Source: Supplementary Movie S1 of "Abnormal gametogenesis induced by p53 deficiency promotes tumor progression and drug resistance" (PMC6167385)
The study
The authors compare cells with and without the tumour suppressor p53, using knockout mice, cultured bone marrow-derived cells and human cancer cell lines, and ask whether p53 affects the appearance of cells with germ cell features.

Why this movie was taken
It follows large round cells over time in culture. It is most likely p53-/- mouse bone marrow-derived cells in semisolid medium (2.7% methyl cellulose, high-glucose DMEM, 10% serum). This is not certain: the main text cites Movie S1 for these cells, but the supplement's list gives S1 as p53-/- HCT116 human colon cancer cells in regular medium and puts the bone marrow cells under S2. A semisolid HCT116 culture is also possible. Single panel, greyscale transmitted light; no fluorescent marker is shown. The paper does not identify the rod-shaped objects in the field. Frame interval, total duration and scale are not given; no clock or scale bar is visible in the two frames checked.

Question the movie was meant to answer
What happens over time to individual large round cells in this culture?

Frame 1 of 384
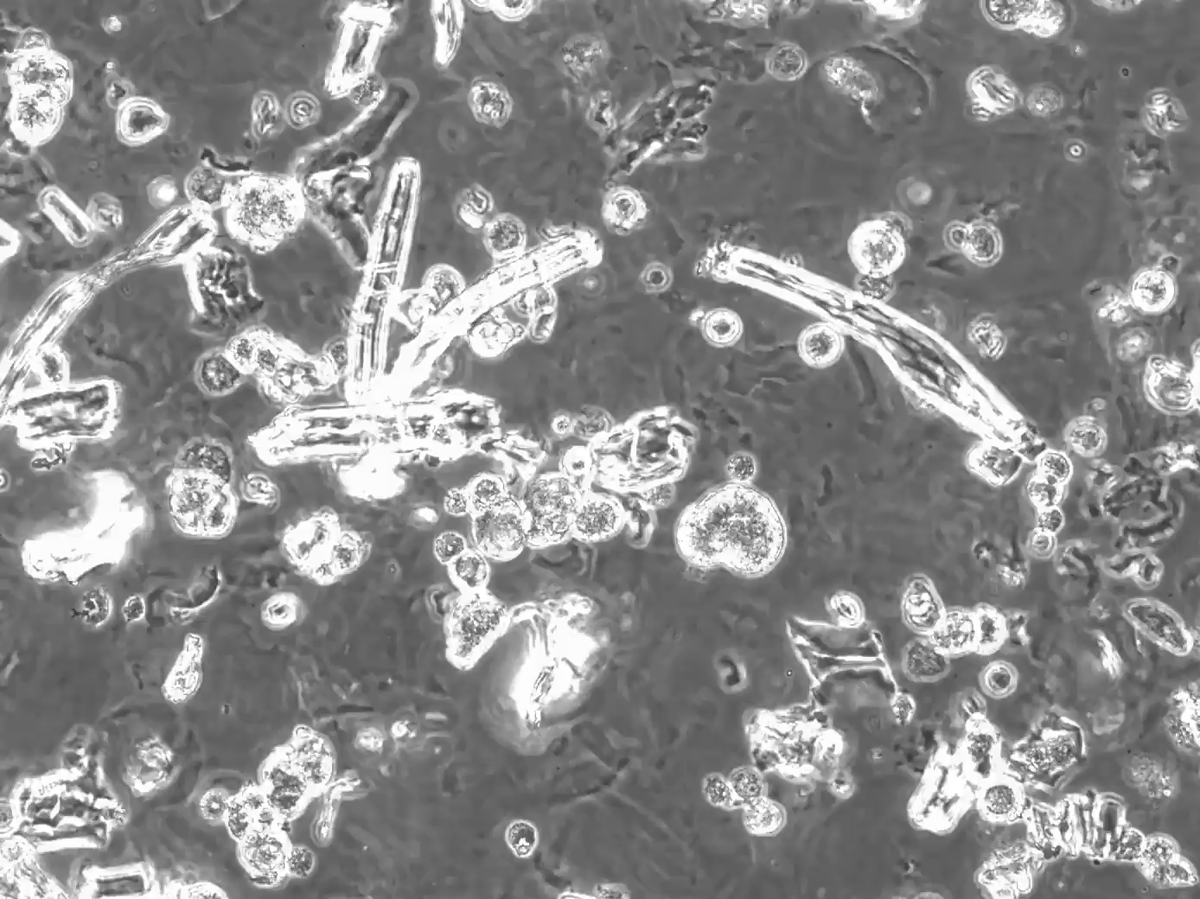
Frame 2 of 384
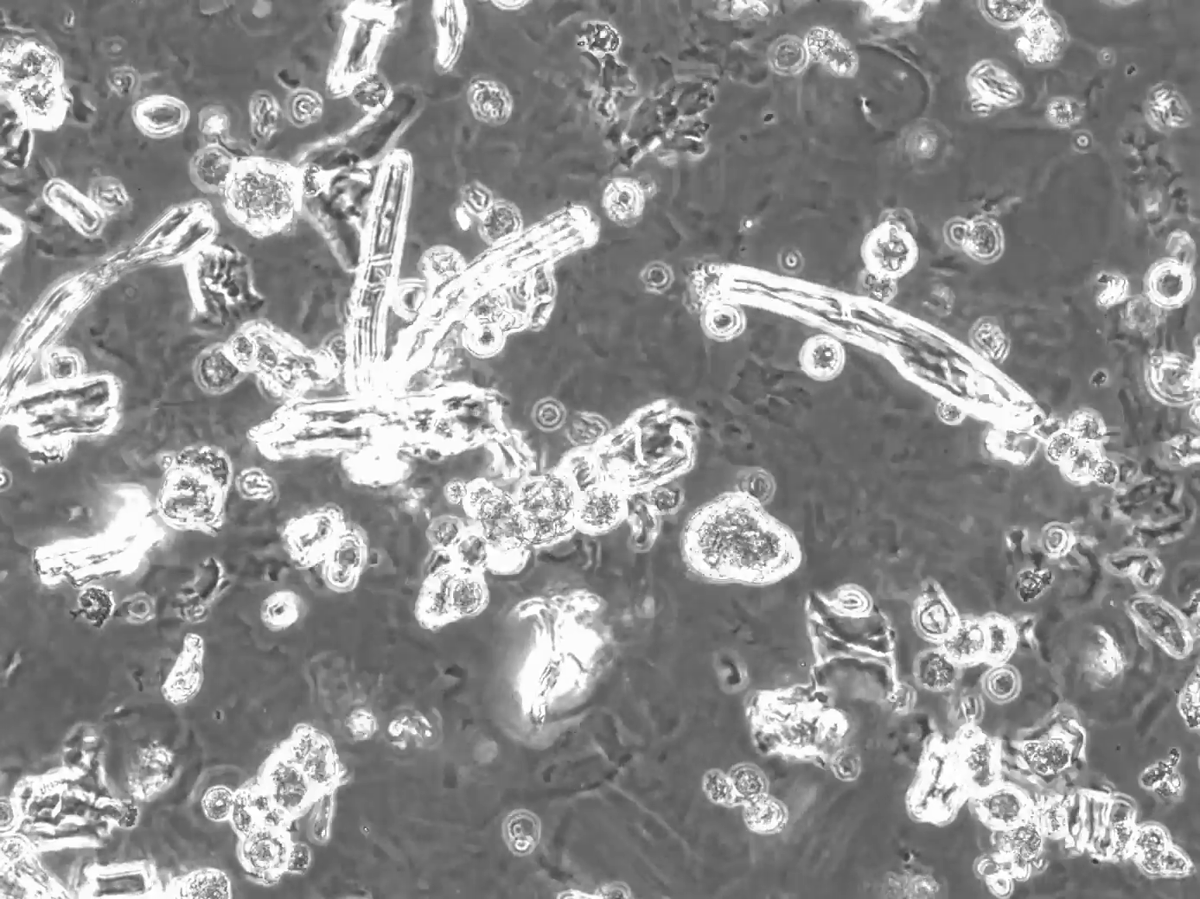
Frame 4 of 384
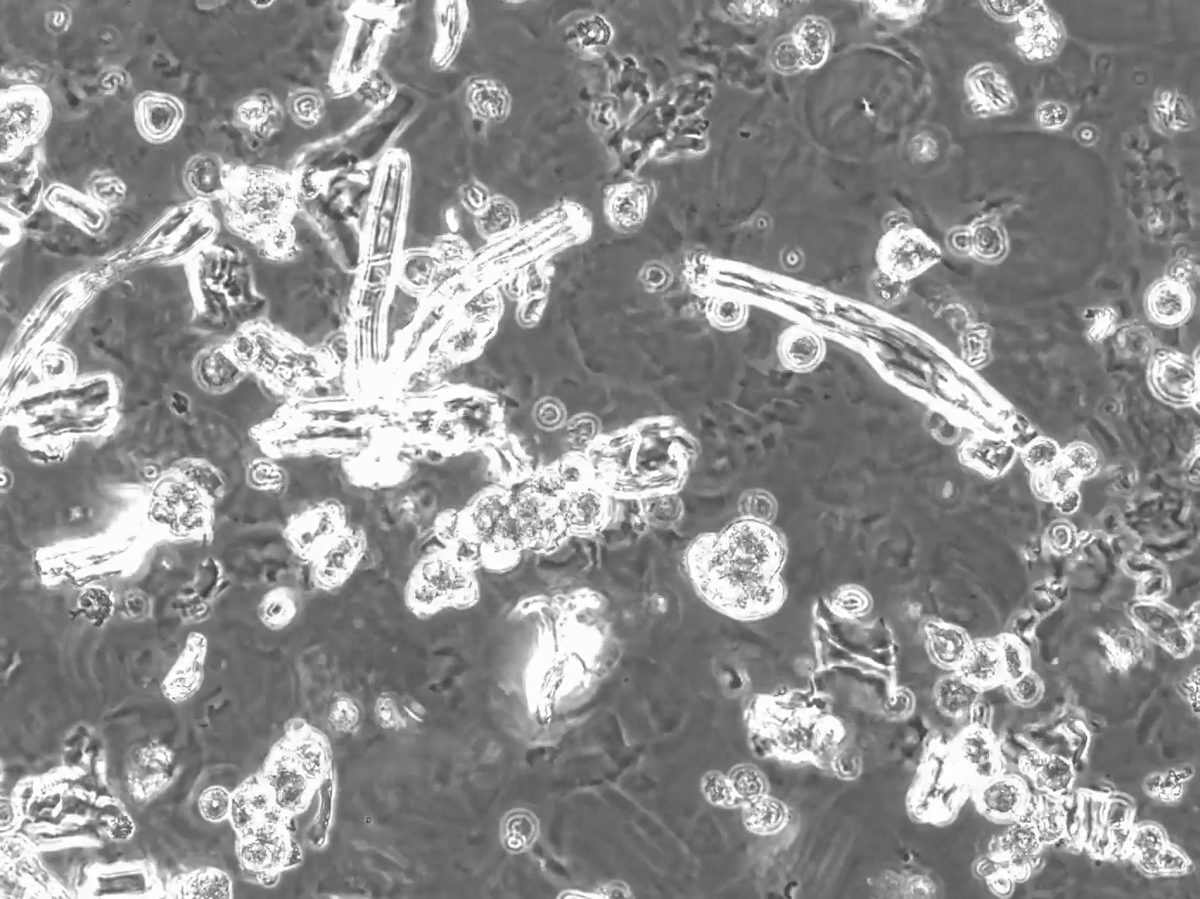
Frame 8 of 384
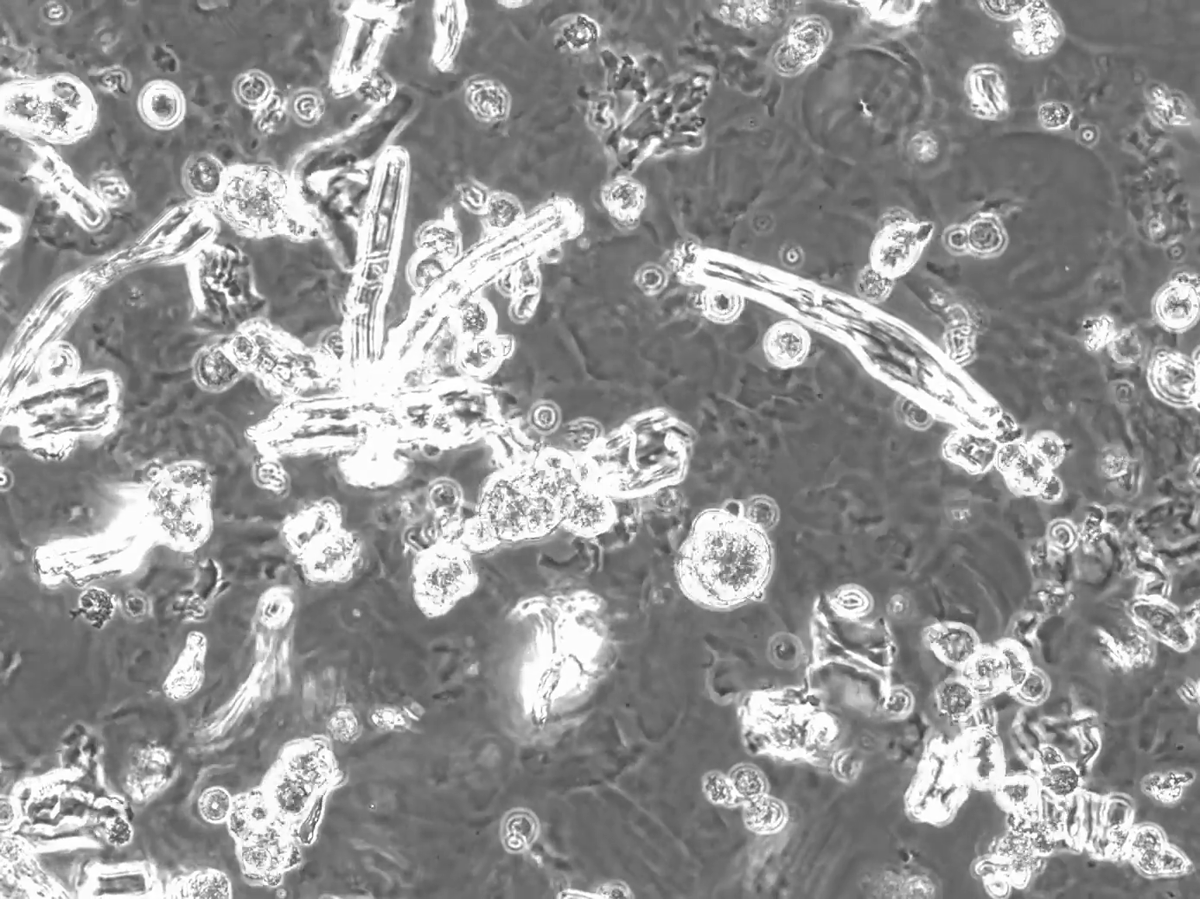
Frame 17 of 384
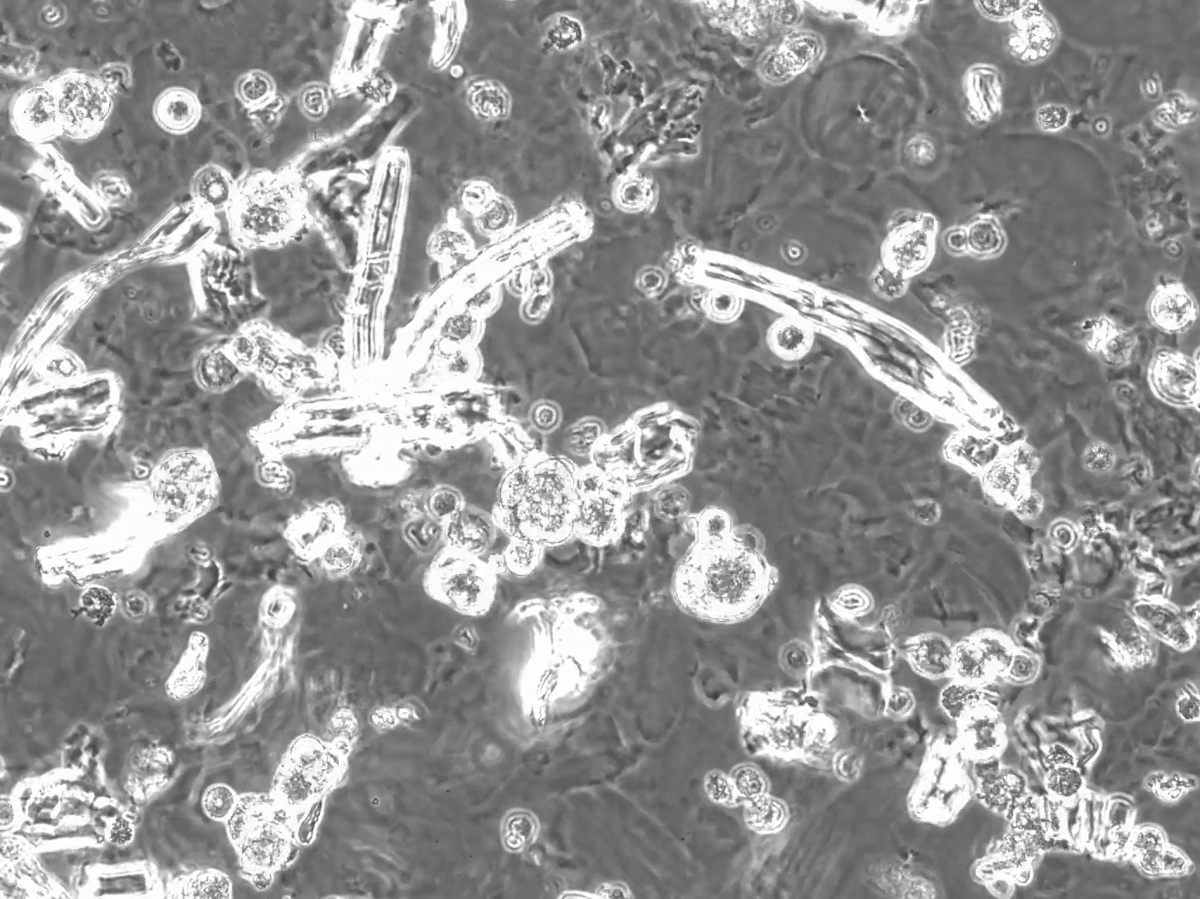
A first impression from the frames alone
One smooth 'giant cell' turns into several joined units at roughly constant area. Seen: in the first in-focus stretch (1-47) the body has one granule pool and a nearly continuous outline, even when indented or lobed. In the last (177-384) it repeatedly opens into rounded, bordered units (234, 296, 329, 384), and some units have their own granular centre inside a clear margin, as in the base cell at 296. The notes put its compact area late at about the early value. Inference: this could be a cell cluster losing compaction, or one polyploid or multinucleate cell being partitioned without growth, which would resemble cleavage. The change from one granule pool to several is the most useful clue, because shape alone cannot separate the two. Compaction could also have hidden several pools early on.

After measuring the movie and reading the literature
Smooth giant body loosens into units, then re-rounds
One large smooth body in a cell culture later shows several joined rounded units, but it was already lobed early and one unit that bulged out was taken back, so this unlabelled film cannot show whether a giant cell divided or a clump of cells loosened and tightened.

The question cannot be decided from this film: it has no membrane or nuclear label and no verified founder, frames 48-176 are defocused, and the attempted separation test did not show a unit coming fully free.

A large rounded body lies apart from rod-like debris. The first reader saw it begin as one smooth body with one granule pool and end as joined units of about the same area, and wondered about cleavage of a giant cell.

The end state is real. Median solidity falls from 0.967 to 0.921, and frames below 0.93 rise from about 5 of 47 to about 131 of 208; units with their own granular centres are visible. The start is less simple: it is round with one central pool at about 20-47, but frames 4-12 show clefts, lobes and a bordered cap. Projected area rises about 12% and swings between about 6,100 and 11,800 pixels late. Static objects are sharper late in 4 of 6 regions, which exaggerates granule contrast, yet patches and lobing still increase within the late stretch.

One unit was followed closely. It emerges at 227-231, hangs by a bright bridge at 236-237 and is taken back by 245-249. Ordered cleavage would not be expected to do this, but a clump or a single multinucleate body could. One of three neighbouring groups packs from several bordered cells into a near-circle by frame 20, so roundness does not prove one cell. The other two did not pack this way, nor did a bumpy body in MOESM3, and none of the three clearly shows the giant body's single pool and clear rim.

I therefore lean only weakly, about 50%, to a compacted clump loosening and tightening. Partition of one giant cell (about 22%) and reversible lobing of one multinucleate body (about 20%) remain open. Neither of two other movies clearly repeats the sequence; MOESM4 shows a body flattening and acquiring borders, which could favour a giant cell.

The paper already claims that large cells become embryo-like structures and spheres, and a legend probably belonging to this film says a large cell divides into a sphere. Giant cells forming spheroids, budding and cleavage-like models are in print. The supplementary figure images were not viewed. What remains is a caution about one body: early lobing and one reversible unit mean a single-cell start is not shown.

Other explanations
(a) One polyploid or multinucleate cell partitioned, cleavage-like (about 22%). For: single pool and clear rim at 20-47; patches increase gradually from 177 to 340 with only modest rise in projected area; a paper legend claims a large cell divides. Against: early clefts, unequal units, the one followed unit went back, no 2-4-8 order in the sampled frames, founder unverified, frames 48-176 defocused.

(b) One continuous multinucleate body that reversibly lobes or buds (about 20%). For: bridge at 236-237 and re-absorption by 249; fast shape change at 6-9. Against: rounded units with nearly complete rims and their own granules.

(c) Focus or saturation as the sole cause (under 5%). For: 4 of 6 static regions are sharper late. Against: outline lobing and patch number increase within the late stretch at similar focus.

(d) Arrival of outside cells (remaining few per cent). Small cells touch the body at 1-18; not tracked through the defocused gap.

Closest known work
Nearest: PMC6167385 (source, opened). Same structures, read as oocyte-like cell to embryo-like structure to sphere. What is left beyond it is only a caution: early lobing and one reversible unit in this film.

PMC6553492 (opened, passages; review): says single drug-induced giant cancer cells recapitulate blastomere-to-morula development and proposes cleavage-like division; also describes embryo compaction with indistinguishable cell borders, the confound here. Differs: paclitaxel-induced, with markers; no tracking of this kind in the passages read.

PMC4918945 (opened, passages): a single CoCl2-induced giant epithelial cell grows into a spheroid in Matrigel over 7 days; giant cells bud daughter cells. Differs: other cells, photographed every other day.

PMC5343895 (opened, passages): p53-/- HCT116 form persistent multinucleated giant cells after irradiation. Differs: attached, irradiated cells; no cleavage in passages read.

PMC4089188 and PMC11394378 (not opened; search results only): budding or amitotic division of giant cells.

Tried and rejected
First segmentation jumped to nearby debris after frame 66; redone with debris masked and outlines checked. A connected-component detachment test at 230-244 counted fixed debris as the second component and was rejected; close views show a bridge at 236-237, so detachment is not claimed. The distance-map lobe count returned 1 at visible lobes in 234-241, so it is not used. Patch count is also high in the defocused stretch (3.83), so it is only supporting evidence. No frame interval or scale, so no rates or micrometres. Searches on cluster compaction and oocyte-like cancer cells gave no close match.

